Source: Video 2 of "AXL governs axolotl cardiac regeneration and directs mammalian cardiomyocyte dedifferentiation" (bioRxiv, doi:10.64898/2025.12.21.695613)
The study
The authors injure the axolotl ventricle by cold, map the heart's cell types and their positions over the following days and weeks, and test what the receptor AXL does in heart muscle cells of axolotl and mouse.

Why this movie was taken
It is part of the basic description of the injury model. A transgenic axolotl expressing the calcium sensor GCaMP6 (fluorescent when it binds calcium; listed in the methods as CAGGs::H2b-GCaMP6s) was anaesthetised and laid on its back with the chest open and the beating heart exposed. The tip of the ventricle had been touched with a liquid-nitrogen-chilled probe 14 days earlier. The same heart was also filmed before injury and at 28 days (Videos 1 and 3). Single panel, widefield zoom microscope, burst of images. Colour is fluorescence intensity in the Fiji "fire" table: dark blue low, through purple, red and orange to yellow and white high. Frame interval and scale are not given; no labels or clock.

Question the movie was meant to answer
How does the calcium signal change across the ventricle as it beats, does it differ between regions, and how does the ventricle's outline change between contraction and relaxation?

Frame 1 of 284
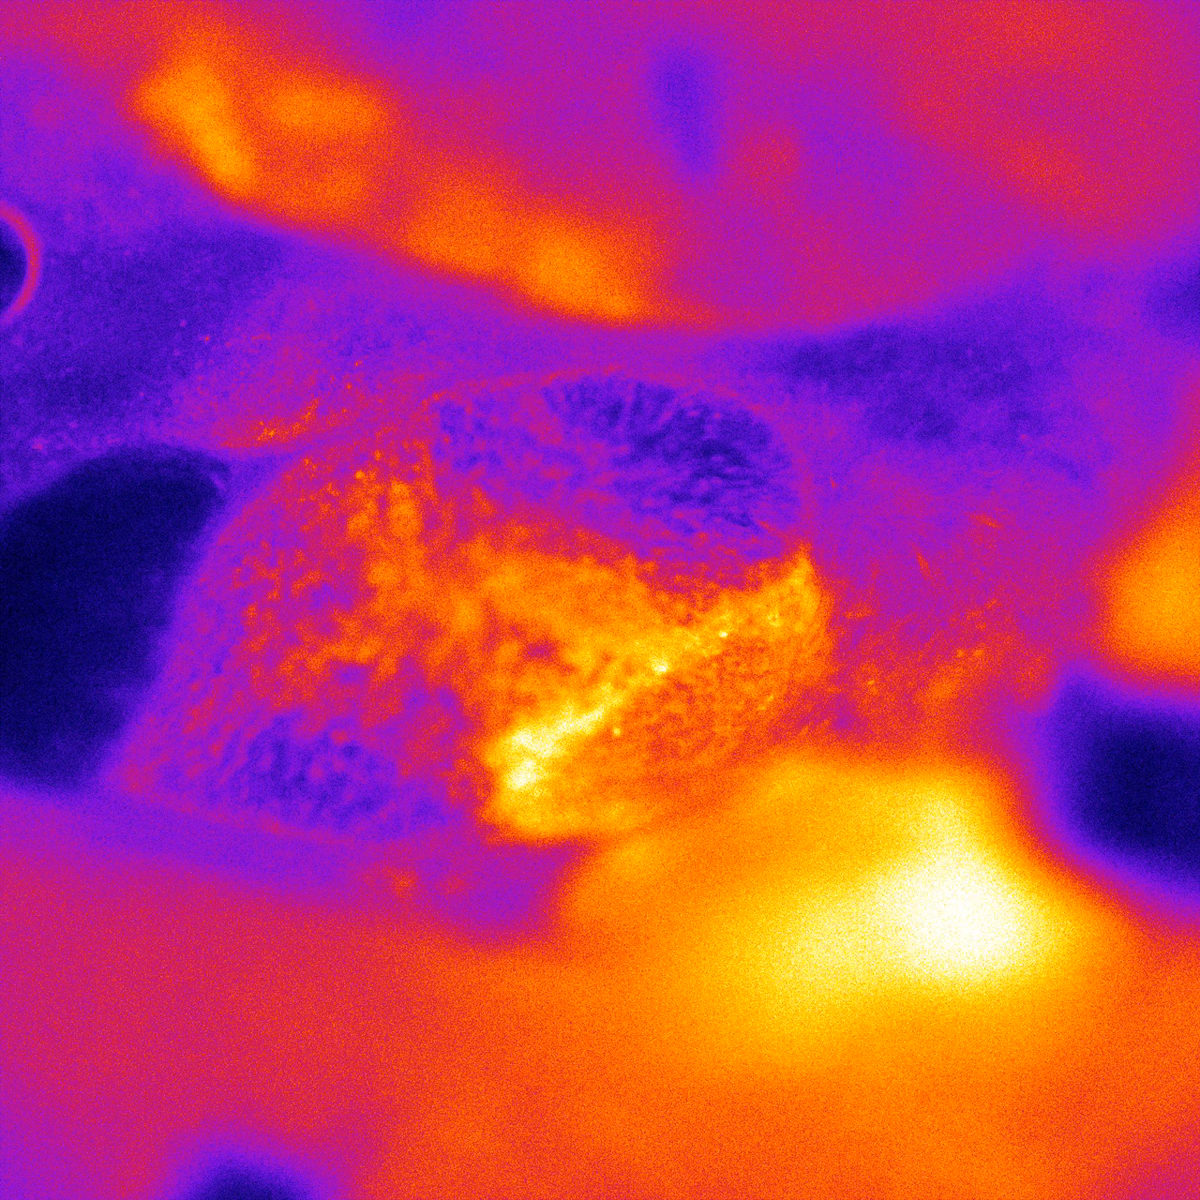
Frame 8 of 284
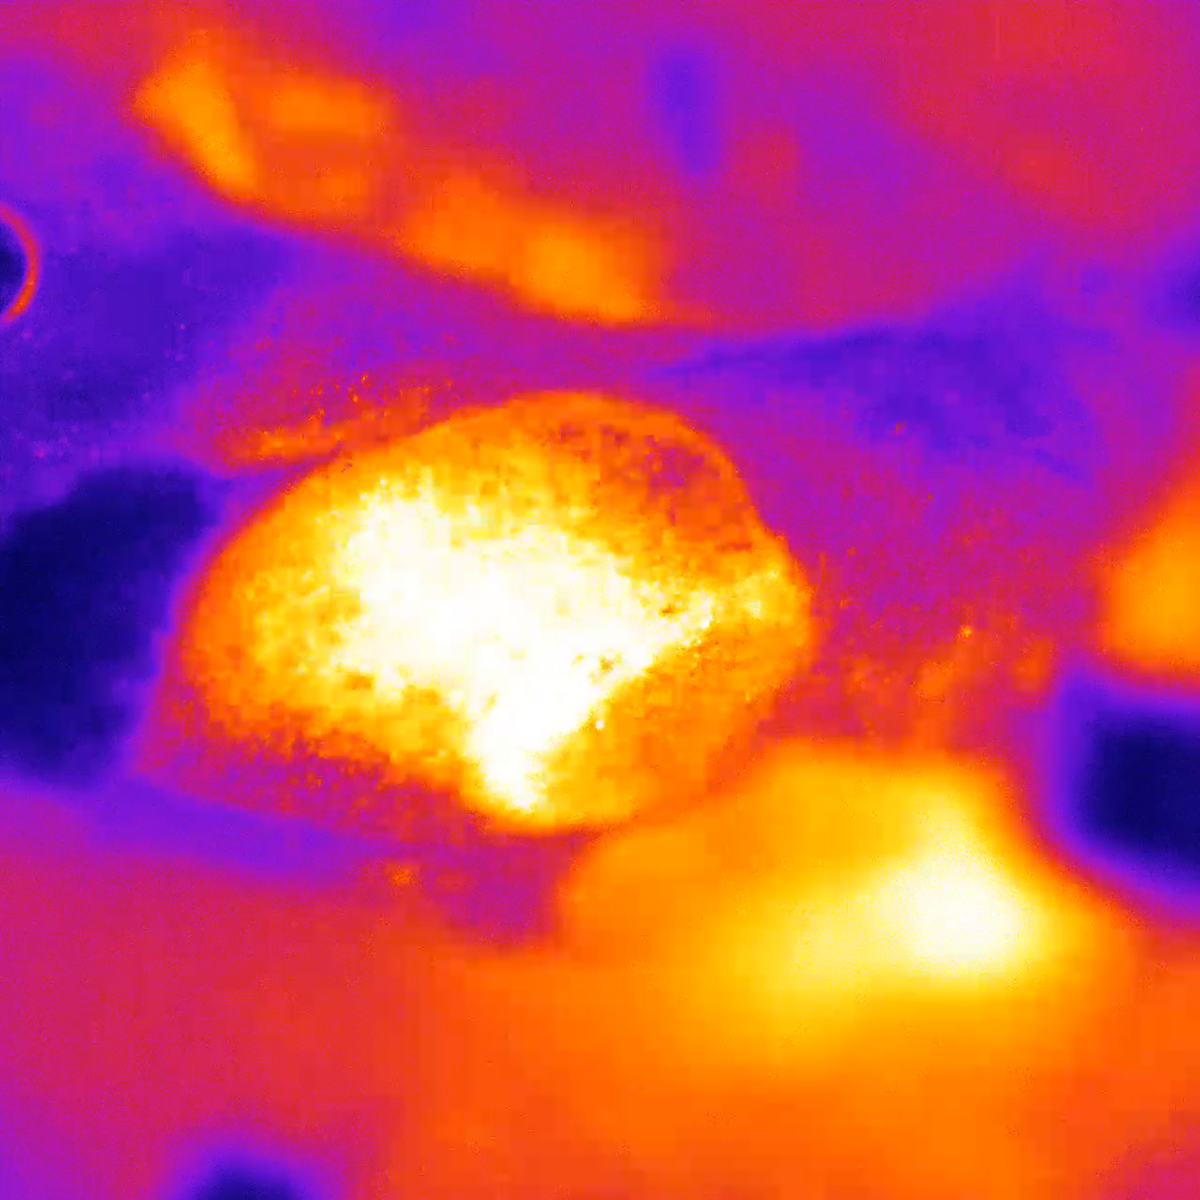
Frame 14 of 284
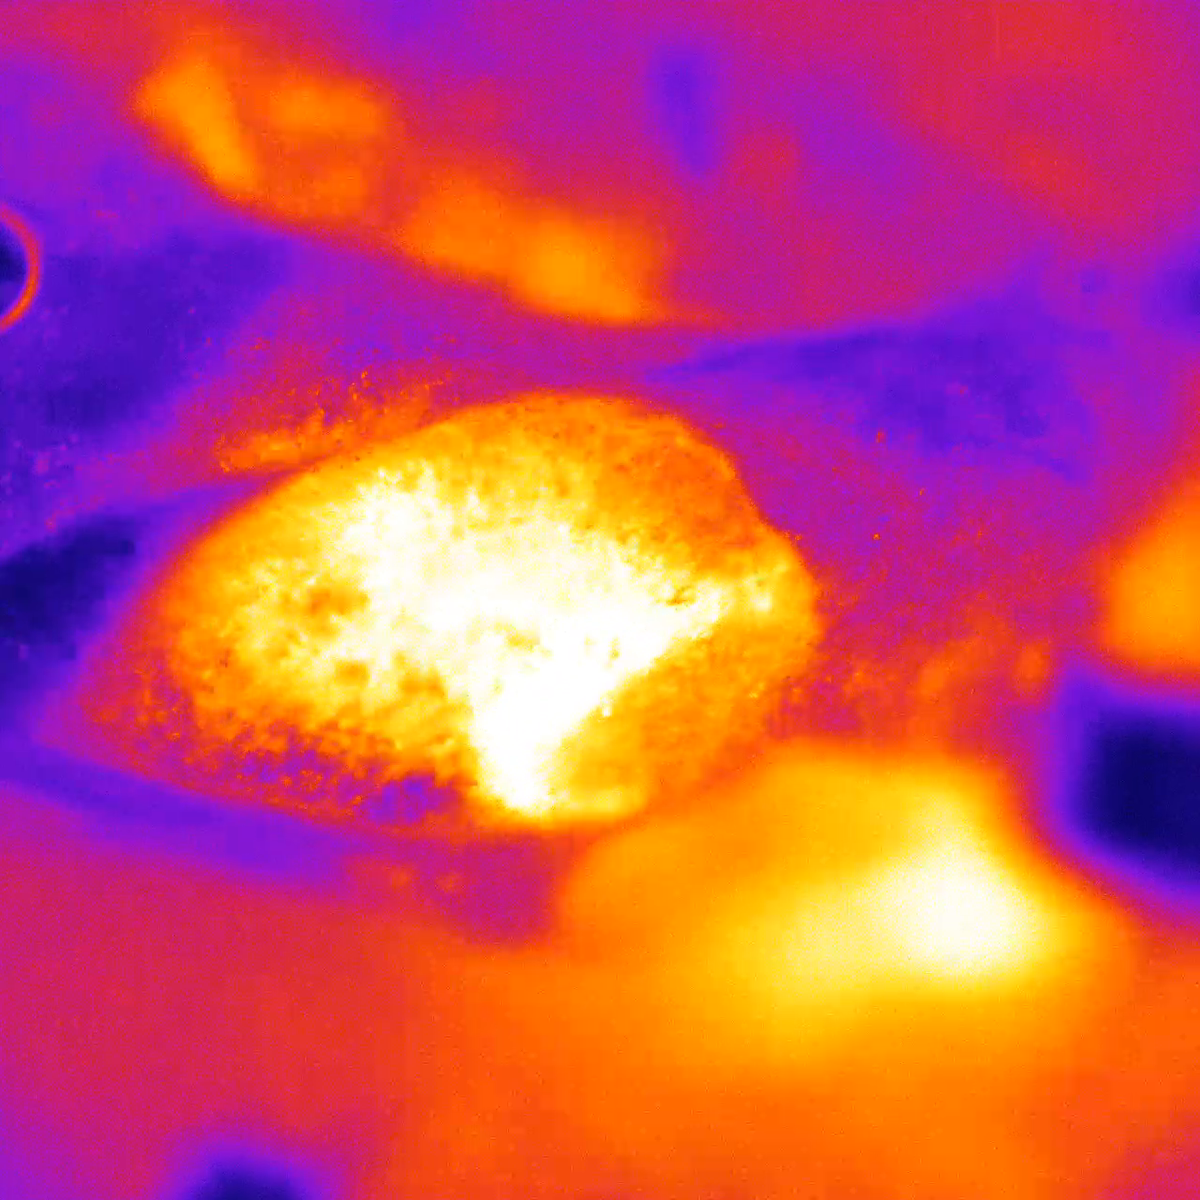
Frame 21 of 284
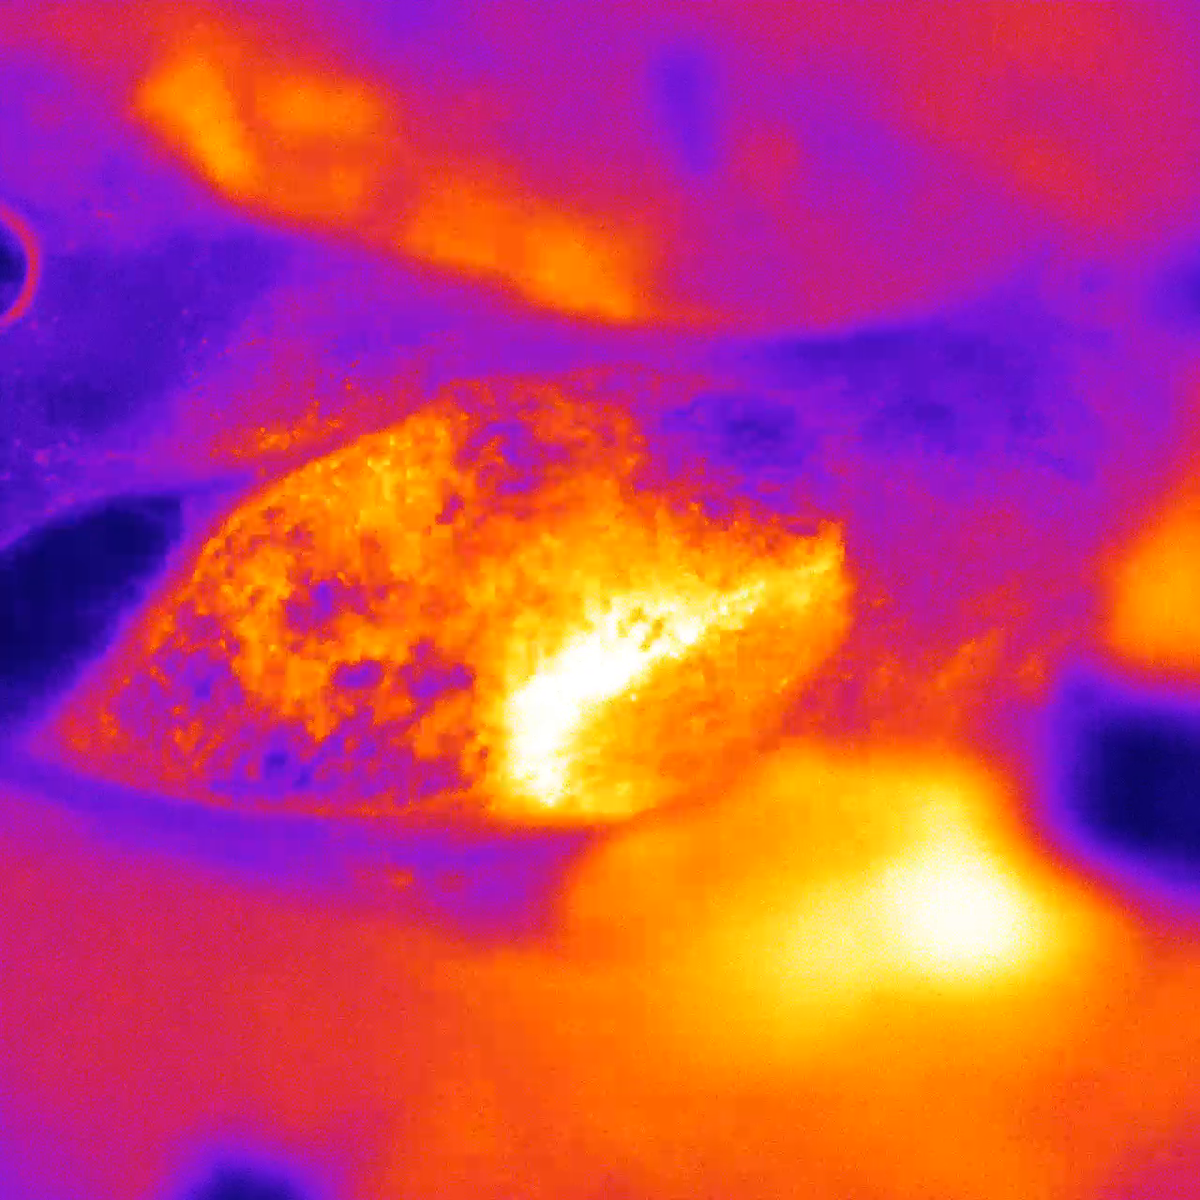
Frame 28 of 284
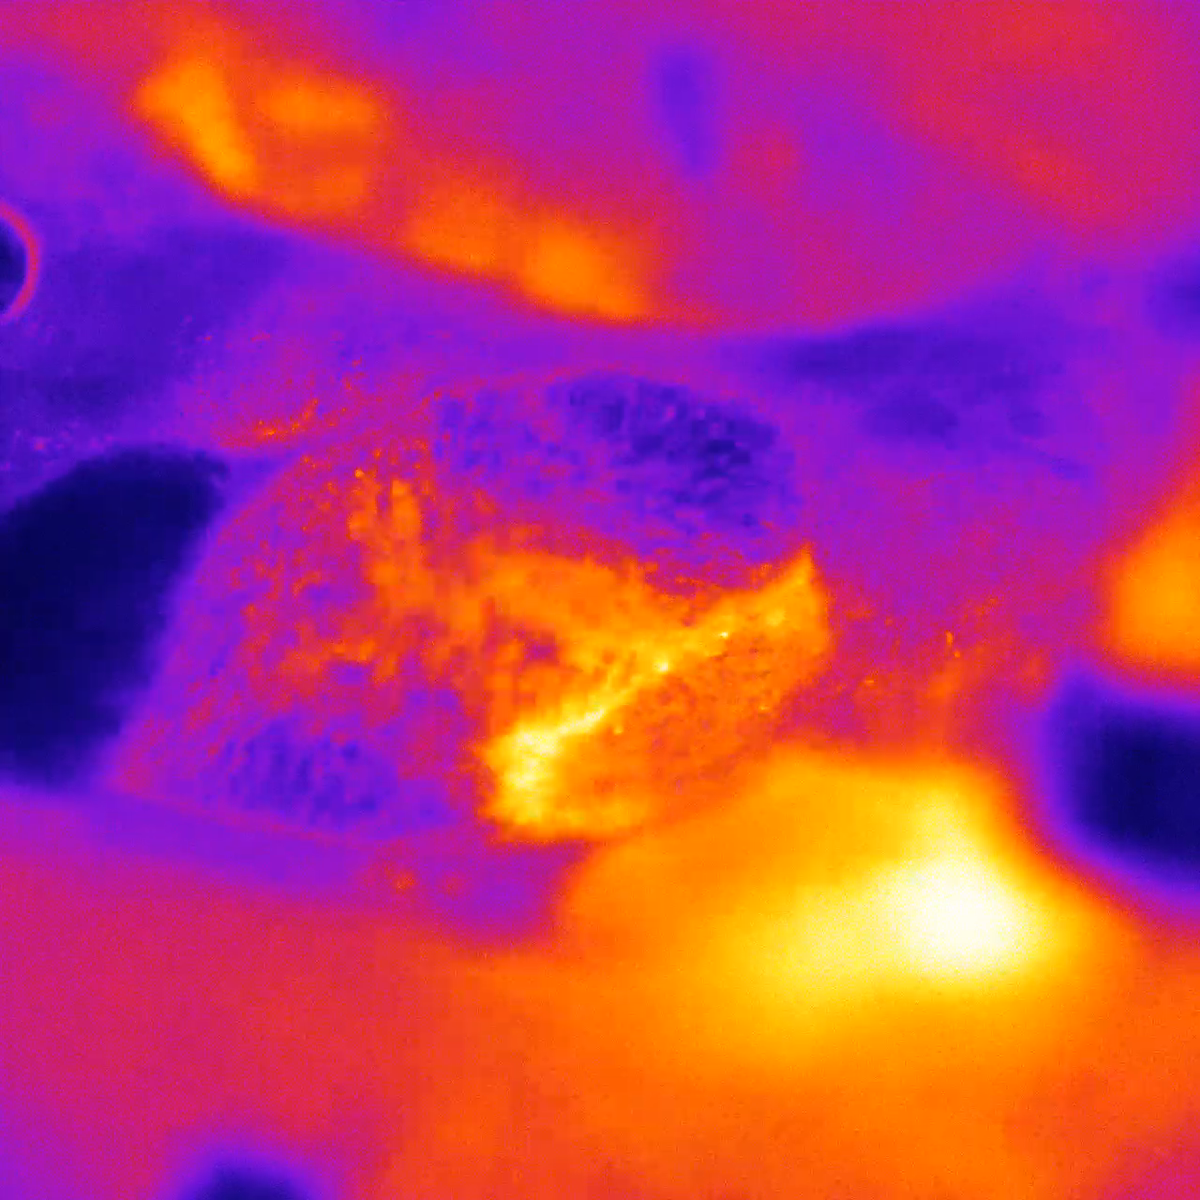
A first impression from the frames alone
The dark space closes from both sides each beat, like an emptying chamber that pulls the ventricle's base toward it. Seen: in the kymograph the dark space's far border and the tissue band above it move inward while the ventricle's edge advances from the other side. They do this in every beat. The far border is already moving before the ventricle's edge reaches the sampled line. The interior also becomes less dark (frames 14 and 17 versus 1 and 28), and the ventricle's side wall is drawn into a point. Inference: a gap passively covered by the ventricle need not narrow from its far side. This favours a blood-filled atrium that contracts, thins its blood layer and pulls the atrioventricular plane outward. That would explain why the side wall extends against the order expected of ventricular contraction. Whole-heart swing or tissue displaced by the ventricle could still contribute.

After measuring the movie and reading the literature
A dark chamber beside the ventricle closes each beat
In the one axolotl filmed 14 days after heart injury, the dark patch beside the ventricle narrows from two sides in every beat, most likely because it is the blood-filled atrium emptying into the ventricle, although no blood flow or atrial calcium could be seen.

In one axolotl heart 14 days after cryoinjury, a dark space lies against the base of the ventricle. The first reader saw it close from both sides and proposed an emptying atrium that pulls the base toward it. The tests that would prove this, blood flow, atrial calcium or an ECG, cannot be made from these files.

What is seen holds up. The ventricle's wall comes forward in 10 of 10 beats, the visible dark area falls by 38%, and its upper border comes down by about 30 half-resolution pixels while the wall advances about 40. The border leads the wall at half-travel by 1-2.5 frames, but which one starts first depends on threshold, and the tissue above drifts earlier still. Tissue outside the heart moves a little, up to 5 pixels sideways. The interior brightens, but in step with chamber size and partly before it shrinks, so glare is a sufficient reason.

A similar chamber closes as the ventricle expands in both other movies. At 14 days closure begins before the left ventricle widens, and the right ventricle is then still shrinking; the right side fills later. Atrial emptying into the base, followed by redistribution inside the ventricle, is the simplest account. Early basal relaxation could coexist, because calcium signal falls there first. Pulling is not shown: blood pushed into the base would stretch it equally well. The chamber also runs out of frame, so sliding contributes to an unknown degree.

Timing differs between the three movies. The main closure falls about 20 frames before the next ventricular calcium rise at 14 days and about 10 frames before it in the other two. Yet weaker closures on the calcium plateau occur in those movies too, heart rate differs, and passive filling is mixed in. A long atrioventricular delay is one reading; fused filling at a faster rate is an ordinary one. The hint of 2:1 conduction in the uninjured heart is weakened by uneven spacing. With one animal, anaesthesia and no frame rate, no effect of injury can be claimed.

The paper traces only ventricle and injury; the dark space is visible but unlabelled in Fig. 1b, and Fig. S1 is histology. That atria fill the axolotl ventricle is established, and fused filling is known in salmon. The core finding is ordinary physiology seen in an unusual view; only the timing is a lead.

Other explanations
Not mutually exclusive; all inferred.
1. Ventricle passively covering a fixed gap: 5%. Against: the upper border moves about 30 px in every beat.
2. Swing or sliding of a constant-size chamber partly out of frame: 20% as main cause, likely contributor. For: left edge is cut; outside tissue shifts up to 5 px sideways. Against: border moves 30-40 px, down and left at once.
3. Ventricular traction on the tissue and upper border: 20%. For: tissue drift starts with the ventricular calcium rise. Against: does not explain the base widening.
4. Early basal relaxation, with bulging or suction: 30%, can coexist. For: low-left and left-base signals fall from phase 10-12 while upper right stays up to phase 17. Against: basal expansion begins at phase 6, and stretch or blood could dim the signal.
5. Pericardial fluid or another dark organ: 10%. No direct identification either way.
6. For the interior brightening alone, glare or defocus instead of thinner blood: 60%.

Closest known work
Nearest, opened by passages: PMC5570274, axolotl MRI, states that both atria pump blood into the single ventricle. Same: chamber sequence. Differs: ventricular volumes only. What is left as new: a border-by-border description beside ventricular calcium in one heart, and the timing lead.
Opened by passages: PMC9635730, salmon inflow is monophasic or biphasic and early filling fuses with atrial filling at faster rates; an ordinary explanation for rate-dependent timing. PMC3439475, slow atrioventricular canal muscle in ectotherms including Xenopus. PMC5617899, benzocaine and MS-222 act on sodium channels in axolotl; no AV timing in passages read.
Title/abstract only: PMC4328963, PMC11831768, PMC13327319, PMC4274112 and PMC4390243.

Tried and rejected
Gradient-peak border tracking and correlation of the thin band and ring: jumped to wrong edges, discarded (a check crashed). Fixed-threshold dark area at 28 d: contaminated because the relaxed ventricle is also dark. Threshold wall tracking found no peaks at 28 d and fails at the calcium trough in the uninjured movie; on its row 330 the peaks are spaced 15-16 and 38, which does not support regular 2:1 beating. Harmonic phase map as an atrial calcium test: dominated by moving edges, inconclusive. Interior brightening as proof of thinning blood: rejected.

